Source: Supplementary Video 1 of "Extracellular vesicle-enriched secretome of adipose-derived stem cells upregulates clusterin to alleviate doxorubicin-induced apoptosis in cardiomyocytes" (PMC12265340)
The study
The authors expose cultured cardiomyocytes to the chemotherapy drug doxorubicin and test what conditioned medium or extracellular vesicles (EVs) from mouse adipose-derived stem cells do to them. Most work uses mouse HL-1 cells; this movie belongs to the part using human induced pluripotent stem cell (hiPSC)-derived cardiomyocytes.

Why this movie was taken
The three videos record spontaneous beating under different treatment conditions. Cells were plated in coated 96-well plates, kept 8 days, then treated with 1 µM doxorubicin for 24 h; wells were recorded before and after treatment. Which condition this file shows (for example untreated, doxorubicin, or doxorubicin with EVs) is not stated. Single greyscale panel, inverted phase-contrast microscope, 20× magnification, no fluorescent marker. The methods give 10 s per recording; no clock or scale bar is visible, and many of the file's 222 frames are repeats (about 54 distinct).

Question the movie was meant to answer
Do the cells in this field beat spontaneously, and if so, how often and with what contractile motion?

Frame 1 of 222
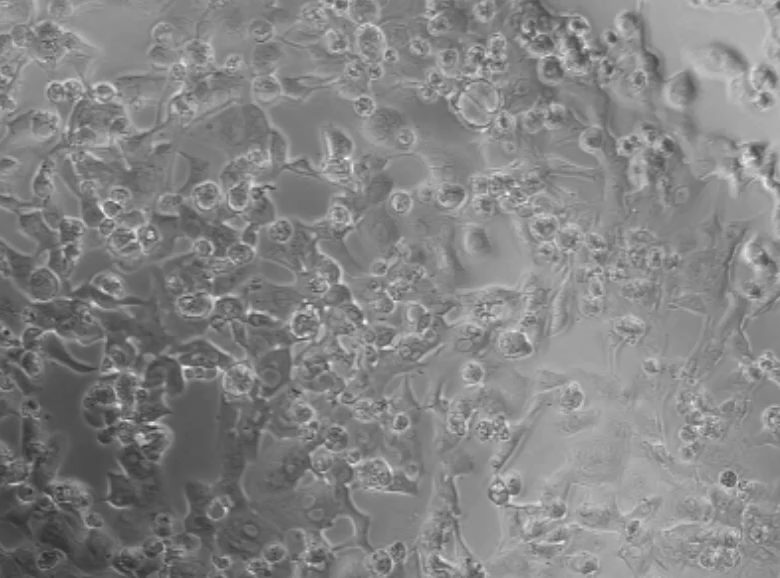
These are human cardiomyocytes derived from induced pluripotent stem cells, which normally beat without a nerve supply. Their immature membranes drift to threshold through pacemaker currents and calcium leaking rhythmically from the sarcoplasmic reticulum. Each action potential admits calcium, which triggers further release, and the sarcomeres shorten until pumps clear it. Gap junctions pass the impulse on, so a connected sheet twitches as one while isolated islands keep their own rhythm. Doxorubicin is known from other work to poison topoisomerase IIβ and damage mitochondria, disturbing both calcium handling and survival; the study asks whether stem-cell EVs protect against this. Beating is the functional readout.

Here the cells form a patchy network rather than a closed sheet: thin, spread cells join through sheets and drawn-out processes around bare gaps, so contraction could spread along some routes and be blocked at others. Fine parallel striations near the denser region are probably stress fibres or tension folds, too coarse to call sarcomeres. Many rounded, refractile, granular cells lie singly or in clumps on this layer, probably dying or poorly attached. That fits drug injury, but also ordinary plating losses, so it does not identify the treatment. A single frame cannot show whether anything beats.

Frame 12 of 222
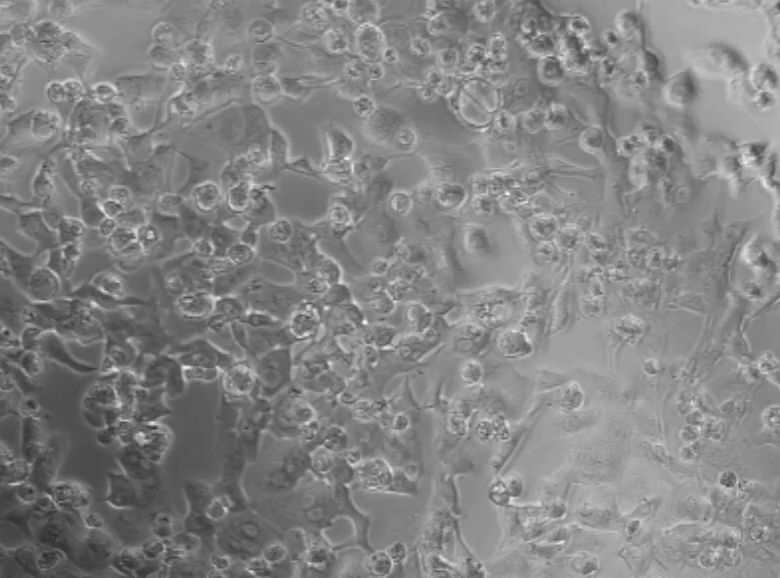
The cardiomyocyte network contracts in this interval, weakly and from several places rather than as one sheet. The cluster around the large clear rounded body is displaced first, along with a lone granular spread cell away from it. About 0.2 s later, if the file spans 10 s, the cells below the large flat cell, the bridge along the bare gap and the process near the bare margin have been pulled too. Neighbouring patches move in different, often opposing directions while the field as a whole does not shift, so this is local shortening rather than a knock to the plate.

Calcium has therefore probably entered and triggered further release, and the sarcomeres are shortening. Travel is small, at most a few per cent of a rounded cell's width, so few myofibrils or strong adhesion may limit it. In another hiPSC-cardiomyocyte sheet, contraction also began at several sites, not in the order of electrical spread (PMC7511828), so the late patches need not mean slow conduction. Relaxation has yet to be seen.

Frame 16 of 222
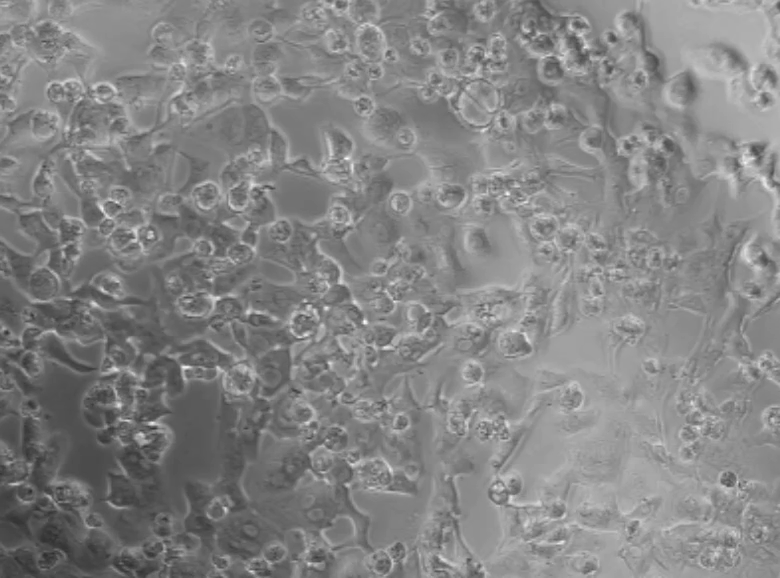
The cardiomyocytes are relaxing, which makes the preceding pull a complete twitch over much of the field. The cells below the large flat cell and those around the bare gap recoil most of the way toward rest, and the cluster by the clear body, first to move, has already returned. The process near the bare margin is still held at full displacement, so relaxation is as uneven as contraction was.

If the file spans 10 s, this step lasts about 0.2 s. Calcium is probably being returned to the sarcoplasmic reticulum and pushed out across the membrane, letting cross-bridges detach while stretched adhesions and neighbours pull the cells back. In isolated hiPSC-cardiomyocytes, contraction takes about 0.16 to 0.45 s and relaxation 0.2 to 0.6 s (PMC3984432), so this speed is ordinary. The lingering margin process could contain myocytes that clear calcium slowly, or it could be towed by neighbours that shortened late.

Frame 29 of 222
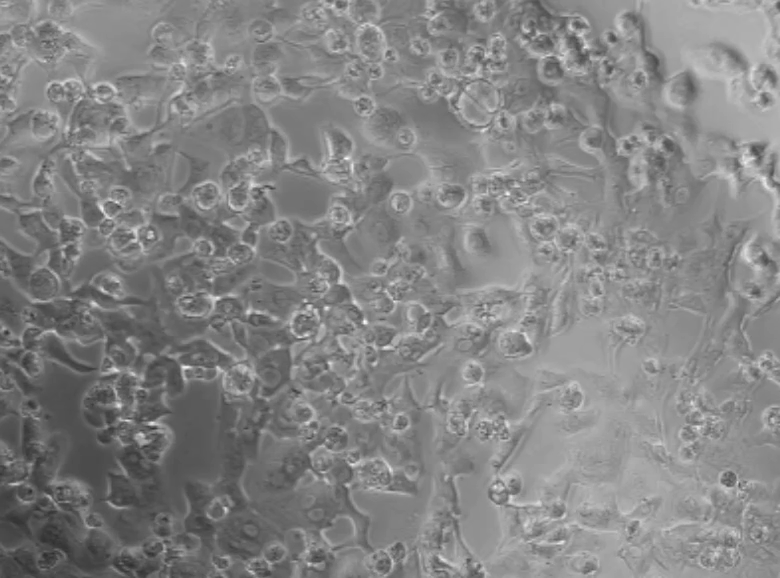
The cardiomyocytes finish relaxing and enter diastole. The process near the bare margin, last to let go, gives up most of its displacement within the first 0.2 s of this interval and is almost home 0.2 s later, if the file spans 10 s; after that the network holds still. The twitch has lasted roughly 0.6 to 0.8 s from first pull to near-complete recoil, and every patch that moved has come back close to where it started.

That elastic return shows the cells kept their attachments and stored the tension of the beat in them. The rounded cells lying on top were carried with the layer and brought back, so their movement does not show that they contract themselves. Cytosolic calcium is now probably low, and the next beat waits for pacemaker currents and calcium leak to bring a leading cell to threshold. One twitch gives no rate yet.

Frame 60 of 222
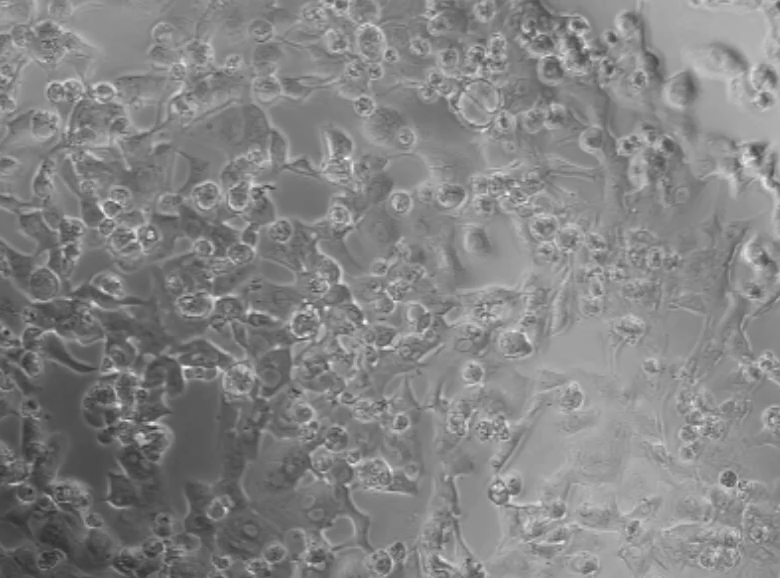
The cardiomyocyte network stays in diastole, and no island within it twitches on its own. Spread cells keep their borders, bridges keep their length, and the rounded cells riding on top hold their spacing throughout.

If the file spans 10 s, this rest lasts about 1.4 s, several times longer than the twitch before it. Seven or so distinct images fall inside it, so a second beat of the same size would have been seen. The leading cells are probably depolarising slowly toward threshold, while the rest wait to be recruited. That no patch fires alone in the pause suggests one shared trigger, electrical or mechanical, even though the patches did not move together. The rhythm is therefore slow: about 2.2 s have passed since the last peak, so the rate is below roughly 28 beats per minute. A basal rate of 25 to 32 per minute has been reported in one hiPSC-cardiomyocyte study (PMC5065579), so a pause of this length need not mean injury.

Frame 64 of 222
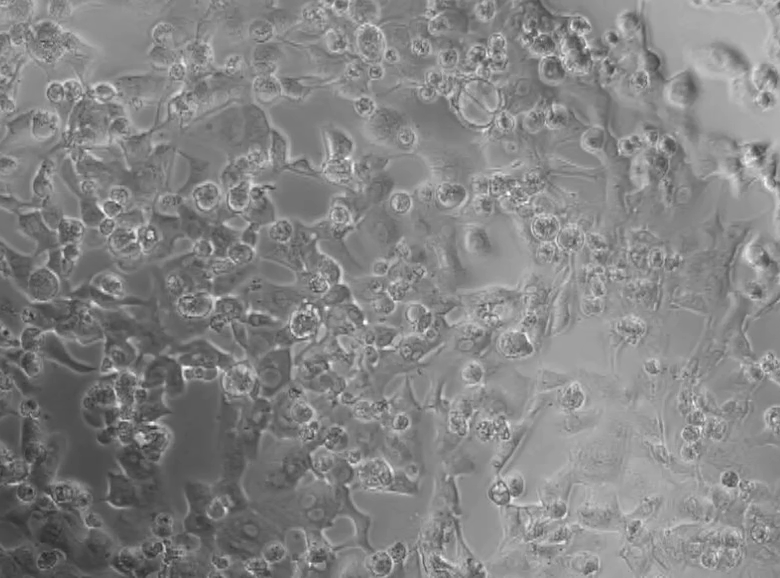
The cardiomyocytes start a second beat. The cluster by the clear body is already at full displacement, the cells below the large flat cell and the margin process are well on their way, and the bridge along the bare gap is less than halfway there. This is the same set of patches, pulled in the same directions as in the first twitch, with the same cluster leading.

That repeat makes spontaneous beating the best reading. If the file spans 10 s, about 2.5 s separate the two onsets, giving a first estimate near 24 beats per minute. A consistent leader suggests a fixed pacemaker site in or near that cluster, probably the myocytes whose membrane and calcium clocks run fastest, or simply those that turn excitation into shortening soonest. A sudden sharpening and sideways stretch of the whole image also occurs here; it comes from the recording and should not be read as the layer being towed toward the margin.

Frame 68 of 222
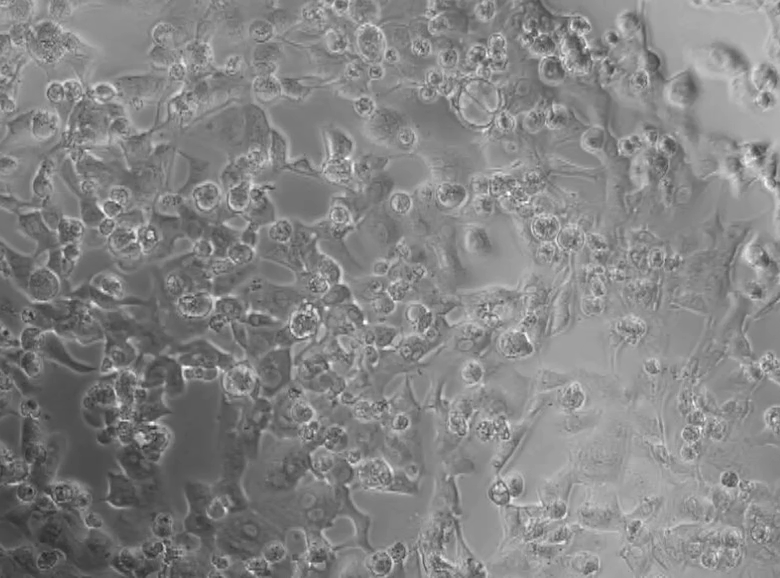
The cardiomyocytes reach the peak of the second beat, but not all at once. The bridge along the bare gap and the process near the margin arrive at full displacement only now, about 0.2 s after the leading cluster if the file spans 10 s, while that cluster is already going back. The network therefore passes tension around: late patches shorten while early ones lengthen, so the layer is partly stretched by its own contraction.

A staggered pull of this kind wastes force, because myocytes that shorten late stretch those that are letting go. The lag could come from slow, winding electrical spread through a broken network, from cells that differ in how quickly they release calcium, or from slack that must be taken up before passive cells move. In another hiPSC-cardiomyocyte sheet, contraction order did not follow electrical order, and the authors suggested variable calcium stores (PMC7511828), so the movement alone cannot choose between these.

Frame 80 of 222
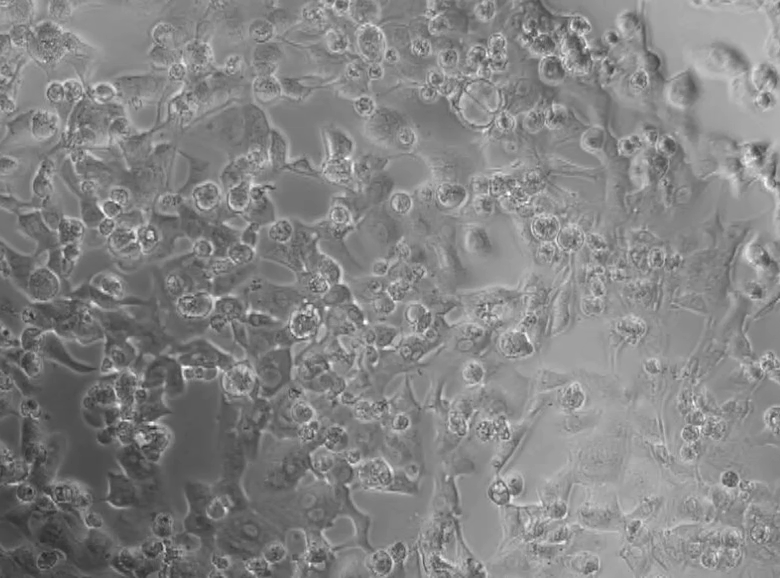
The cardiomyocytes relax from the second beat. The cells below the large flat cell and the bridge along the bare gap are nearly back at rest, and the cluster that led has swung slightly past its resting position. The process near the bare margin is still mostly displaced and again lets go last, as it did after the first twitch.

If the file spans 10 s, about 0.5 s passes here, but no new image was recorded between the peak and the end of the interval. The apparent long hold is therefore a gap in the recording, not a sustained contraction, and relaxation within it cannot be timed. The overshoot of the leading cluster is probably mechanical: its own sarcomeres have relaxed while neighbours that shortened later are still drawing it the other way. Recoil over most of the field points to working calcium removal and argues against contracture.

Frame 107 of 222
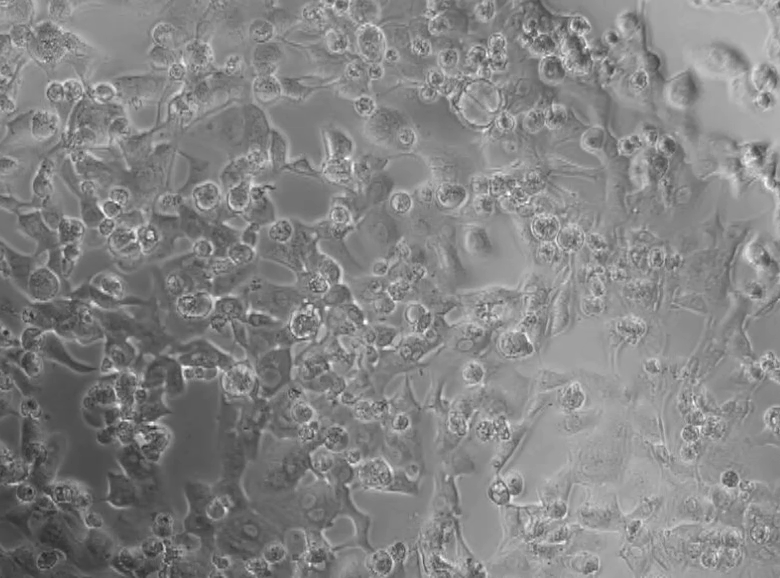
The cardiomyocytes complete the second relaxation and settle into another diastole. The process near the bare margin gives up most of its remaining displacement within about 0.2 s, if the file spans 10 s, and the leading cluster creeps back from its small overshoot over the next half second. After that, spread cells, bridges and the rounded cells on top hold still.

This two-stage ending, a quick recoil followed by a faint slow creep, fits tissue in which active force falls first and stretched adhesions and passive cells then settle. A slow tail of calcium removal could add to it; in another hiPSC-cardiomyocyte sheet relaxation had fast and slow phases that the authors linked to calcium pumping and exchange (PMC7511828). Nothing twitches out of turn, so the network is probably waiting on its pacemaker rather than firing in scattered islands. The temperature of the plate is not known, and cooling would lengthen this pause without any drug effect.

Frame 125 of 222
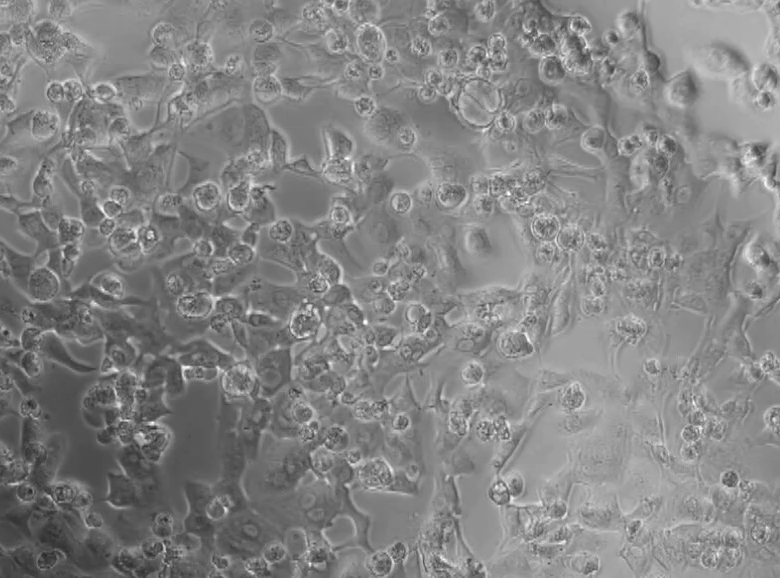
The cardiomyocytes rest for most of this interval and then begin a third beat at its end. The cluster by the clear body and the lone granular spread cell are again the first to be pulled, and the cells below the large flat cell move early too. The bridge along the bare gap has covered only about a third of its usual travel, so the later patches are still being recruited.

If the file spans 10 s, about 2.7 s separate this onset from the last one, close to the 2.5 s before it. With images only every 0.2 s the two intervals cannot be told apart, so the rhythm looks regular at about 22 to 24 beats per minute. A regular rhythm with the same leader favours one stable pacemaker region over several competing ones. The beat arises with no stimulus visible in the field, as expected for myocytes that pace themselves.

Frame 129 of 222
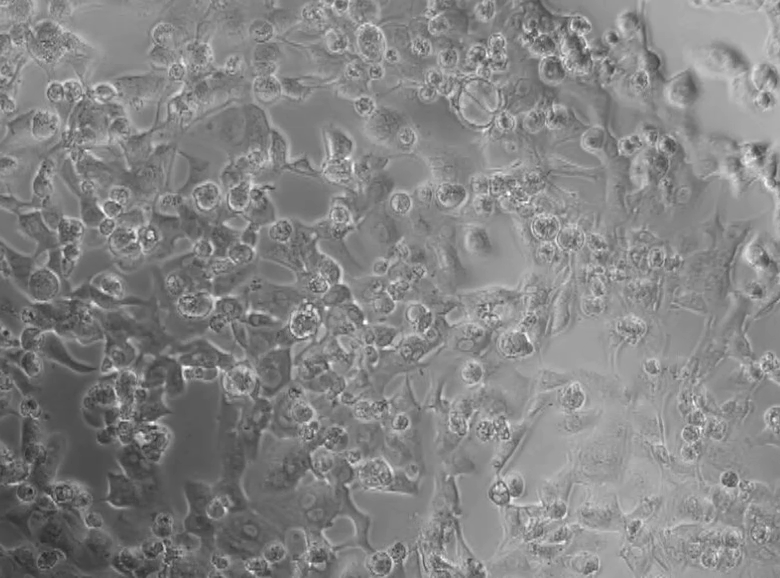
The cardiomyocytes reach the peak of the third beat. The bridge along the bare gap and the process near the bare margin complete their pull, while the leading cluster by the clear body has started to go back, about 0.2 s after it began if the file spans 10 s. The displaced patches and their directions match the two earlier peaks closely, so the network repeats not just a rate but a contraction pattern.

A fixed pattern implies a fixed structure behind it: the same myocytes shorten, and the same attached cells are dragged. Some displaced cells are probably passive, since the rounded cells follow the layer below them. In places the tissue moves hardly at all between moving patches; there, opposing pulls may cancel, or the cells may be non-myocytes or firmly anchored. Travel is still only a few per cent of a rounded cell's width.

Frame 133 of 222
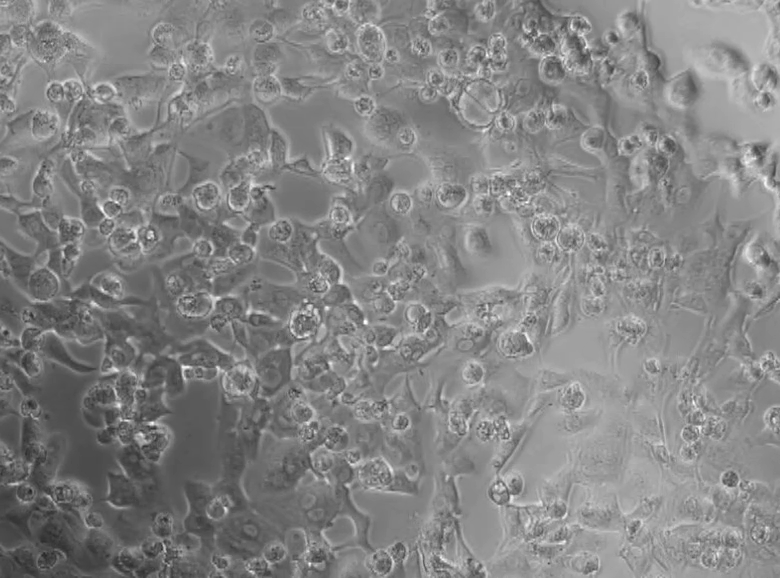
The cardiomyocytes relax from the third beat. Most patches recoil within this step of about 0.2 s, if the file spans 10 s. The cells below the large flat cell are nearly home, and the cluster that led the beat again swings slightly past rest. The bridge along the bare gap keeps about a third of its displacement, and the process near the bare margin keeps most of its own.

The order of letting go therefore repeats as faithfully as the order of shortening. The persistent margin process could hold myocytes with slower calcium removal, but a late start would produce the same lag, because that process was also among the last to reach full pull. Recoil this brisk over most of the layer means cross-bridges are detaching promptly and makes a rise in resting tension unlikely.

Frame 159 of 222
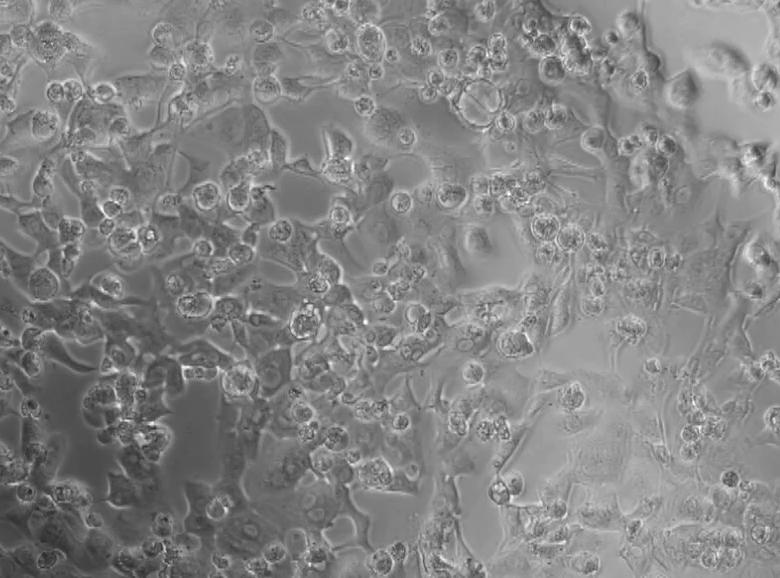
The cardiomyocytes finish the third relaxation early in this interval and then rest. The process near the bare margin drops to about a quarter of its displacement within 0.2 s, if the file spans 10 s, and is close to rest soon afterwards; the leading cluster creeps back from its overshoot. For the remaining half second or more, spread cells and bridges hold still.

Each beat has thus taken roughly 0.6 to 0.8 s of movement in a cycle of about 2.7 s, leaving nearly 2 s of diastole. A long diastole gives the sarcoplasmic reticulum time to refill, so weak shortening is less likely to come from beats crowding each other, and more likely from few or immature myofibrils, small calcium release or a load of passive cells. No local ripple or extra twitch appears, which would be expected if overloaded stores were leaking calcium in visible waves.

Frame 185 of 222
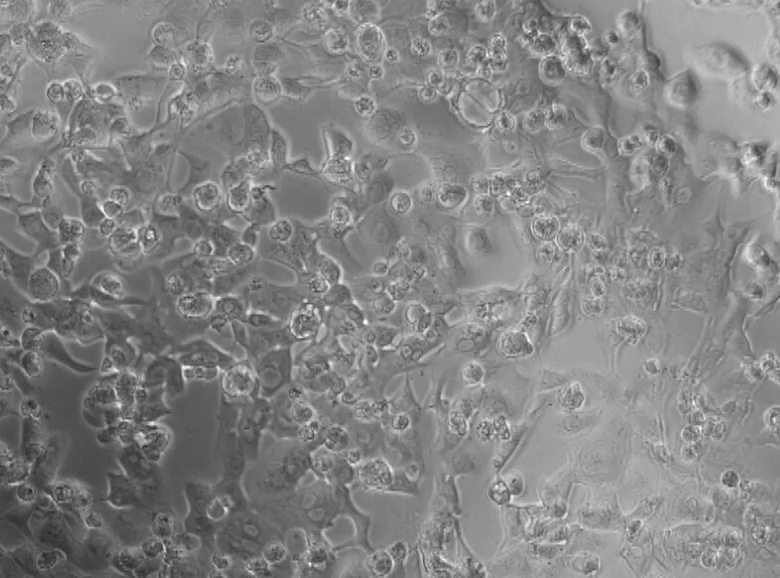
The cardiomyocytes rest for about another second, if the file spans 10 s, and then the fourth beat begins at the end of this interval. The lone granular spread cell is already at full pull, and the cluster by the clear body and the cells below the large flat cell are on their way. The bridge along the bare gap and the process near the margin have barely moved, so the image catches the beat earlier in its course than the previous onset did.

That makes the order of recruitment clearer: the late patches are nearly still while the early ones are well displaced. The onset comes about 2.7 s after the previous one, so the rate holds at about 22 beats per minute. A whole-image refresh shortly before the beat moves no cell and is not a contraction. During the rest, no patch fires by itself, which again suggests that excitation or tension has to arrive from the leading sites.

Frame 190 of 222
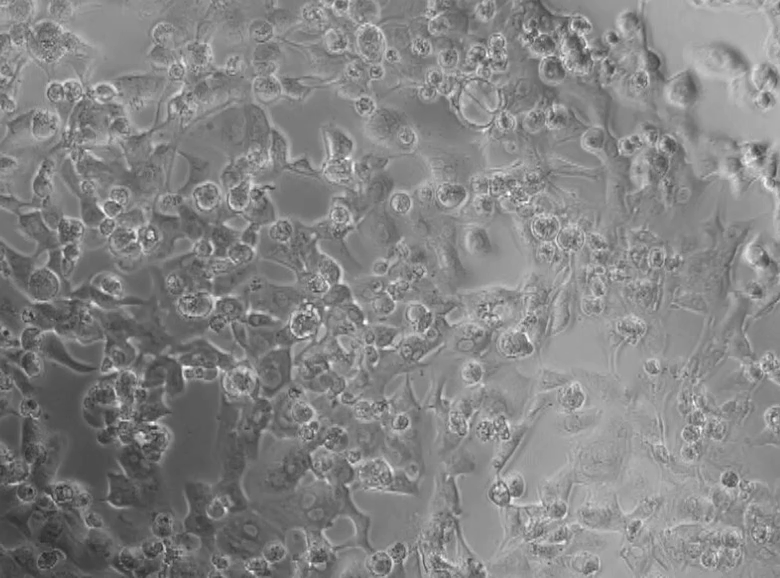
The cardiomyocytes reach the peak of the fourth beat. The bridge along the bare gap and the process near the bare margin, almost still in the previous image, are now fully displaced, and the cluster by the clear body also reaches its greatest pull. Neighbouring patches are again drawn in opposing directions, while the field as a whole stays put.

The four peaks are about equal in size, so the network is neither tiring nor strengthening over the recording, and calcium release probably repeats reliably from beat to beat. If the file spans 10 s, this peak follows the last by about 2.7 s. The late patches gained nearly all their travel in about 0.2 s, which fits active shortening in or close to those patches better than a slow, passive drag from afar, although a taut bridge could pass on a remote pull just as quickly.

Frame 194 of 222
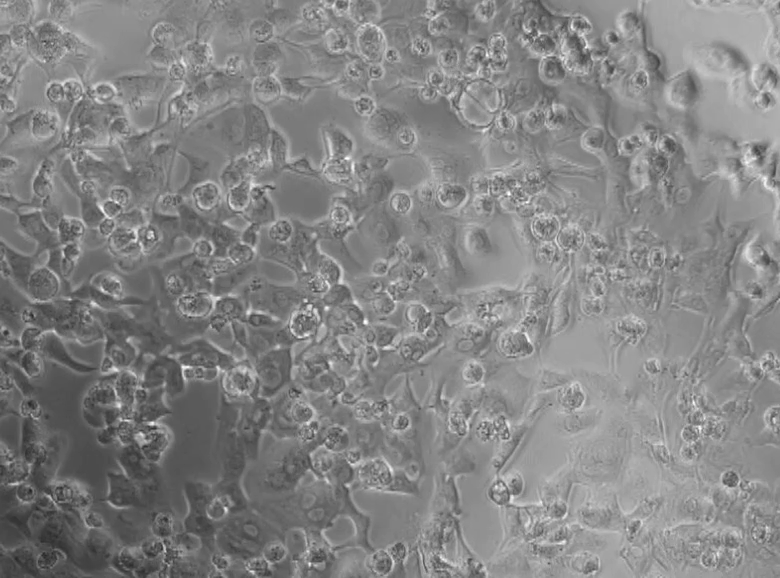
The cardiomyocytes relax from the fourth beat. The cluster by the clear body recoils past its resting position, the cells below the large flat cell return most of the way, and the bridge along the bare gap is about halfway back. The process near the bare margin still holds most of its pull, the fourth time it has let go last.

If the file spans 10 s, this step lasts about 0.2 s. The same leader and the same laggard in every beat suggest that timing is built into the network, through where the pacemaking cells sit, how the patches connect and how fast each handles calcium, and is not a matter of chance. Such uneven relaxation is plausible in a patchy culture and does not by itself indicate doxorubicin.

